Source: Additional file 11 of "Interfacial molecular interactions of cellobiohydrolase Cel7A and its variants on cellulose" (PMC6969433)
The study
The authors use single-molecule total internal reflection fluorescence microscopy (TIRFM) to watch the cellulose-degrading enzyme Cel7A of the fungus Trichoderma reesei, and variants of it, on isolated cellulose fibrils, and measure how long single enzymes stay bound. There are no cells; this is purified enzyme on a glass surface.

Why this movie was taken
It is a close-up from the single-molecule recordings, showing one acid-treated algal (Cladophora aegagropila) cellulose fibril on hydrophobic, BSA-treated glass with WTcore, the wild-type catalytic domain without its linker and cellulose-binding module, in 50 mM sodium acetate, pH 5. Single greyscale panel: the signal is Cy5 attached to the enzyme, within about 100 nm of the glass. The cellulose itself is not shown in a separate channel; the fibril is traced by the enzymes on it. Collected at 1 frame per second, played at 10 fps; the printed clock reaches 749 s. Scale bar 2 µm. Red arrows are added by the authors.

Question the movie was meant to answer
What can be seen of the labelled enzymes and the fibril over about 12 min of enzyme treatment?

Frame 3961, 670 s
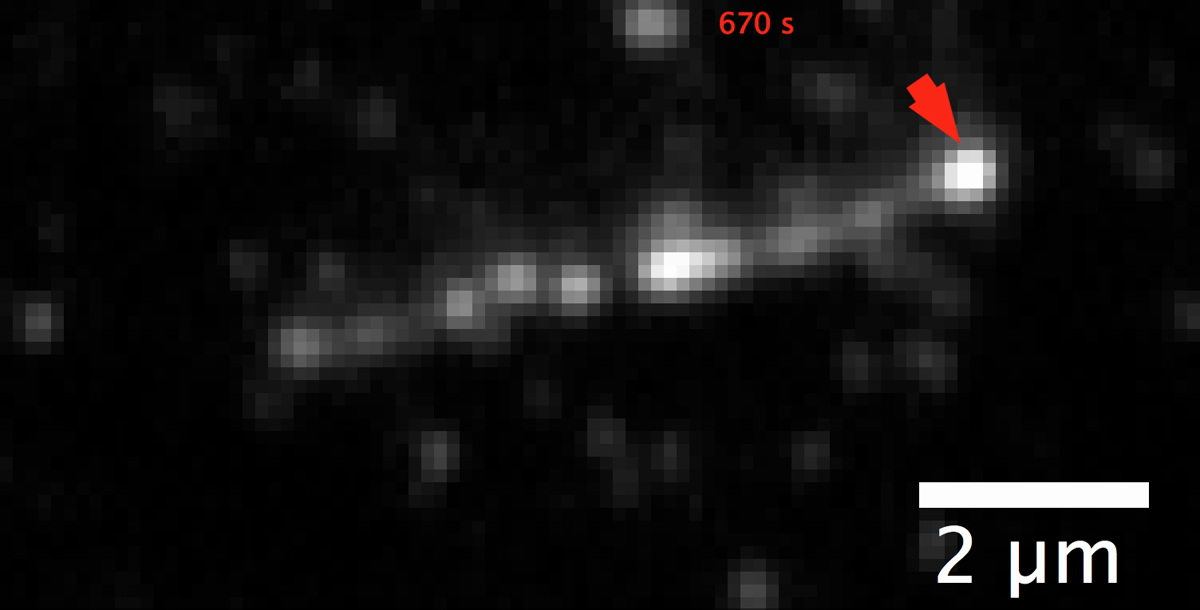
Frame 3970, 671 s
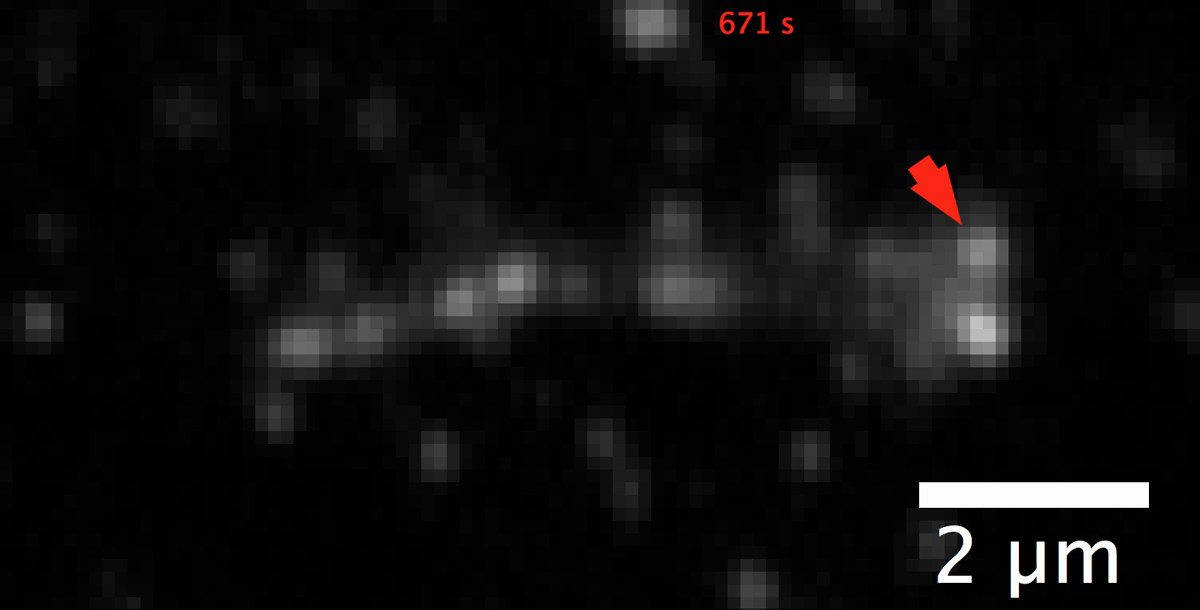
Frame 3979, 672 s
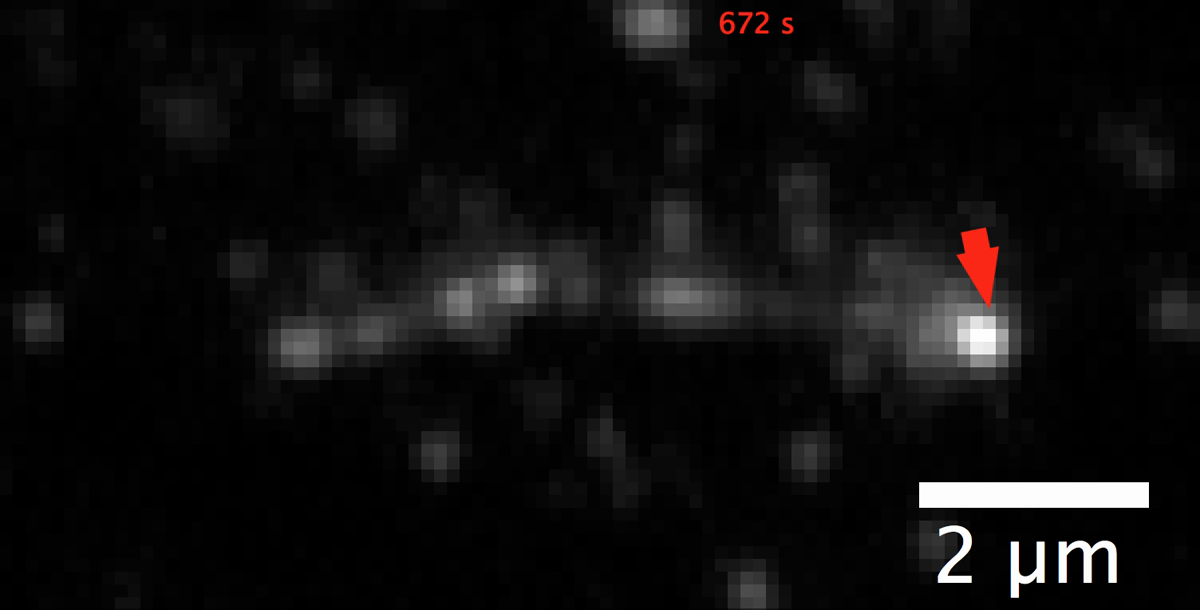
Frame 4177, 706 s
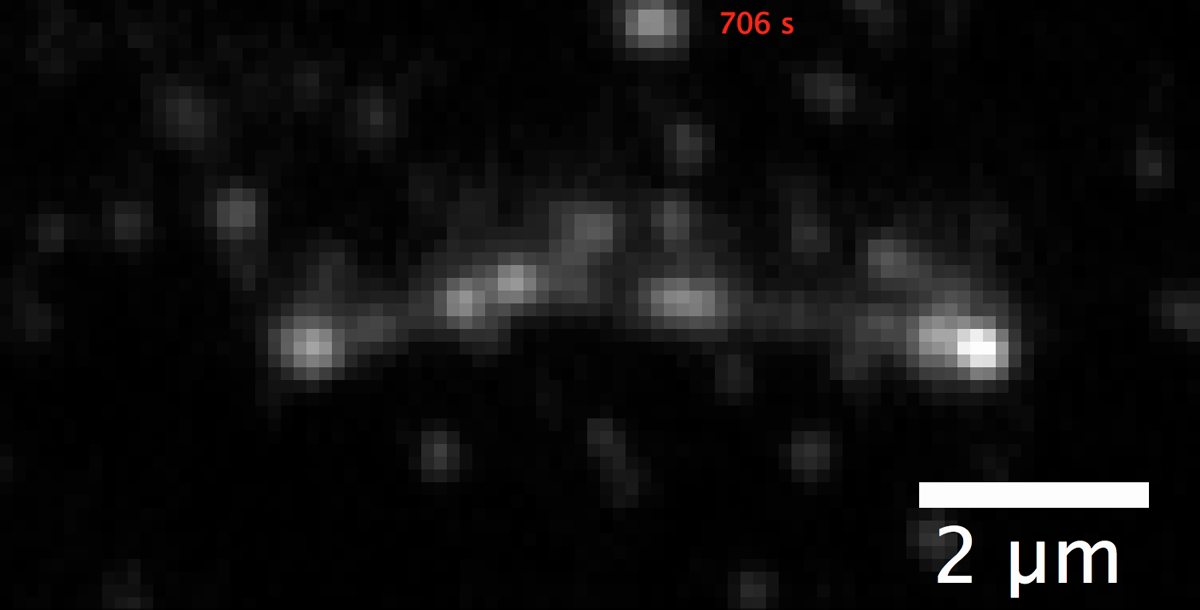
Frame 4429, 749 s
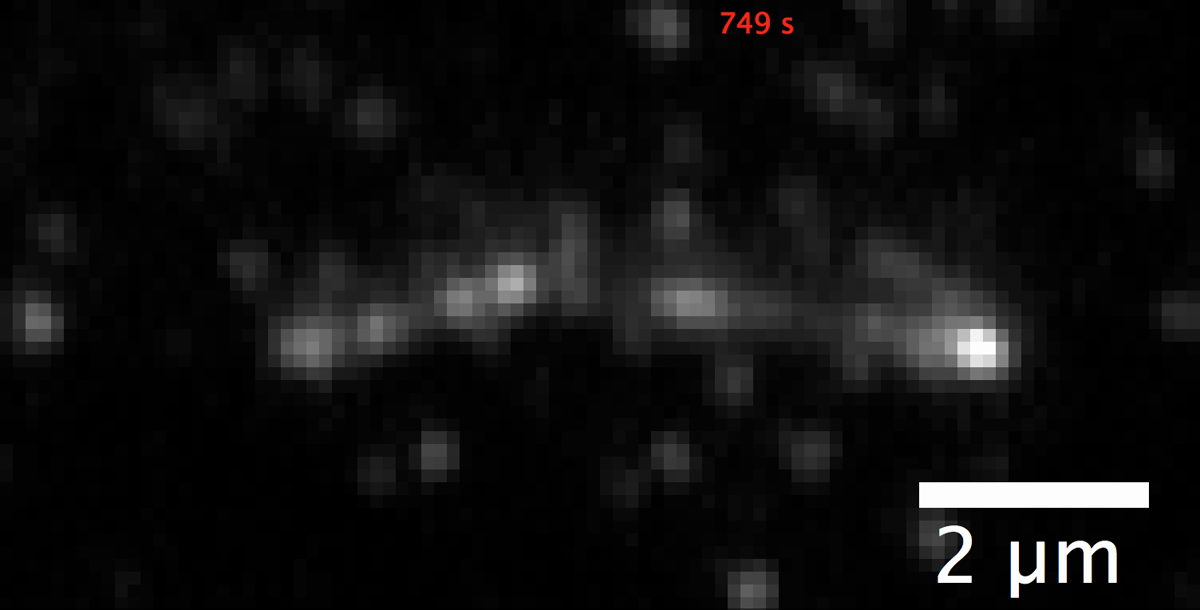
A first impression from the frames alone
After the swing the tip stays bright but the core and mid-arm stay dim for 78 s and are not refilled, as if the arm were bridged above the glass or turned to a different face. Seen: between 670 and 671-672 s the central core loses much of its signal and the compact enzyme spots between core and tip give way to a faint line. The tip is bright and compact again at 672 s. Core and mid-arm are still weak at 685, 706, 727 and 749 s. Inference: before the swing, emptied sites often regained signal within tens of seconds, so simple shedding of enzyme should have begun to reverse. Lasting dimming of the middle with a bright tip suggests that the arm touches the glass mainly at its far end and is lifted through the steep evanescent field in between, or that it rolled so its favoured binding face changed. Dye polarisation alone is less likely, because the tip turned with the arm, although its dyes could be oriented differently. In such assays a change of this kind would be counted as simultaneous unbinding of many enzymes and would distort residence times.

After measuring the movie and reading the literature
Cellulose fibril dims in its middle when swinging
In both filmed swings of enzyme-coated cellulose fibrils on glass (2 of 2), a stretch of the fibril suddenly and lastingly lost part of its glow while the tip stayed bright, and in one of the two the dimming was complete before the tip made most of its move, which suggests, without proving, that part of the fibril first lifted or rolled off the glass.

No test here measures height, so why the fibril dims is inferred. That it dims is measured, in 2 of 2 known swings.

The movie shows labelled cellulase on one cellulose fibril. At 671 s its right arm swings 1.4 µm about a point roughly a third of the way along. Following the same stretch before and after, core and mid-arm keep 34-49% of their light, the stretch nearer the tip 74%, and the tip nearly all. The fall is four times any earlier one. Steady glass spots hold. The core was clipped before, so its loss is a lower bound; the tip is clipped throughout, so its constancy is approximate. The mid-arm is unclipped.

The first reader argued that shed enzymes should soon be replaced. That argument fails: earlier natural drops recover a median 24% in 65-78 s, and the dim arm regains about 13%. Slow refilling cannot separate lift from shedding.

Better evidence is the second swing, Additional file 12, unclipped. At 232 s the proximal fibril has done 81% of its dimming while the tip has done 11% of its movement; at 233 s, 100% and 14%. The tip arrives at 236 s. Bright and faint places lose the same fraction: slope 0.77-0.81, intercept near zero, against 0.94-1.04 in null comparisons. The far end does not dim, and the loss lasts to the end. Most of the motion had not happened, so stripping by the swing or turning of dyes fits poorly. A stretch leaving the thin lit layer, or rolling, fits best, at about 70%. With a 100 nm decay length the losses would mean about 25 nm there and 70-110 nm in the main movie; the latter exceeds the structures in the AFM figure.

Against: the main movie cannot order swing and dimming, and its arm is less cleanly proportional (slope 0.39, intercept +33, r 0.89). Smaller steps after the swing looked like attenuation, but the unmoved left arm trends likewise, so this is not counted. The arm shows no extra jitter. A lost enzyme-rich strand is not excluded.

The paper calls both events kinking and prints these seconds in Fig. 9, where the dimming can be seen; the passages read do not comment on it. That fibres standing off the glass change TIRF brightness is known (PMC10824242). What I did not find described is a sudden dimming tied to a fibril swing, 2 of 2, and before most of the movement in 1 of 2. Two-depth TIRF or interference reflectance would decide.

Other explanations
Enzymes stripped off by the motion: about 18%. For: one-way loss; slow refill is NOT evidence against it, since after 36 natural drops median recovery at 65-78 s was 24% (quartiles -31 to 43%) vs 1-31% per site after the swing; main-movie order is unknown. Against: in MOESM12 dimming precedes most motion and is multiplicative. An enzyme-rich strand or bundle partner peeling away and leaving the field fits both movies as a variant and is not excluded. Dye polarisation from in-plane rotation: about 5%; MOESM12 dims with 11-14% of the rotation done, and the main factor differs along one nearly straight arm. Focus, laser, bleaching: about 2%; the change is abrupt and local, tip and steady glass spots hold. Display clipping: about 2% as cause; MOESM12 fibril has no clipped pixels and mid-arm is unclipped. Remaining about 3%: mixed or unknown.

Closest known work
Nearest: PMC10824242 (opened at passages), Cel7A-Cy5 TIRF: fibres extending away from the surface broaden evanescent excitation and spot intensities. Same principle, static heterogeneity; left as new are a sudden local dimming tied to a swing (2 of 2) and its precedence (1 of 2). PMC4828794 (opened at passages): AFM of CBH I peeling microfibrils, peaks 11-24 nm; possible relative, no fluorescence dimming. PMC8390518 (opened at passages): Qdot-Cel7A TIRF plus interference reflectance of cellulose; a method that could test height, no moving fibril found by words searched. Title/abstract only: PMC4595625 (two-wavelength TIRF height), PMC4491835 (static nanocellulose kinks).

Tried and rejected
The first reader's main argument, that emptied sites normally refill in tens of seconds, failed: natural drops recover a median 24% in 65-78 s, and earlier summed-arm 73 s changes ran -1830 to +1984 (5th-95th percentile), containing the +894 after the swing. Step-size attenuation was first counted for lift, then dropped because the unmoved left arm trends the same way. Mid-arm jitter 0.21 vs 0.23 px: no waving arm. Haze above the main movie's left arm: 10.2-11.9 to 9.2-10.8, SD 1.7, not significant; the haze claim is for MOESM12 only. Raw unclipped data of this event were sought in MOESM3-5 and not found.

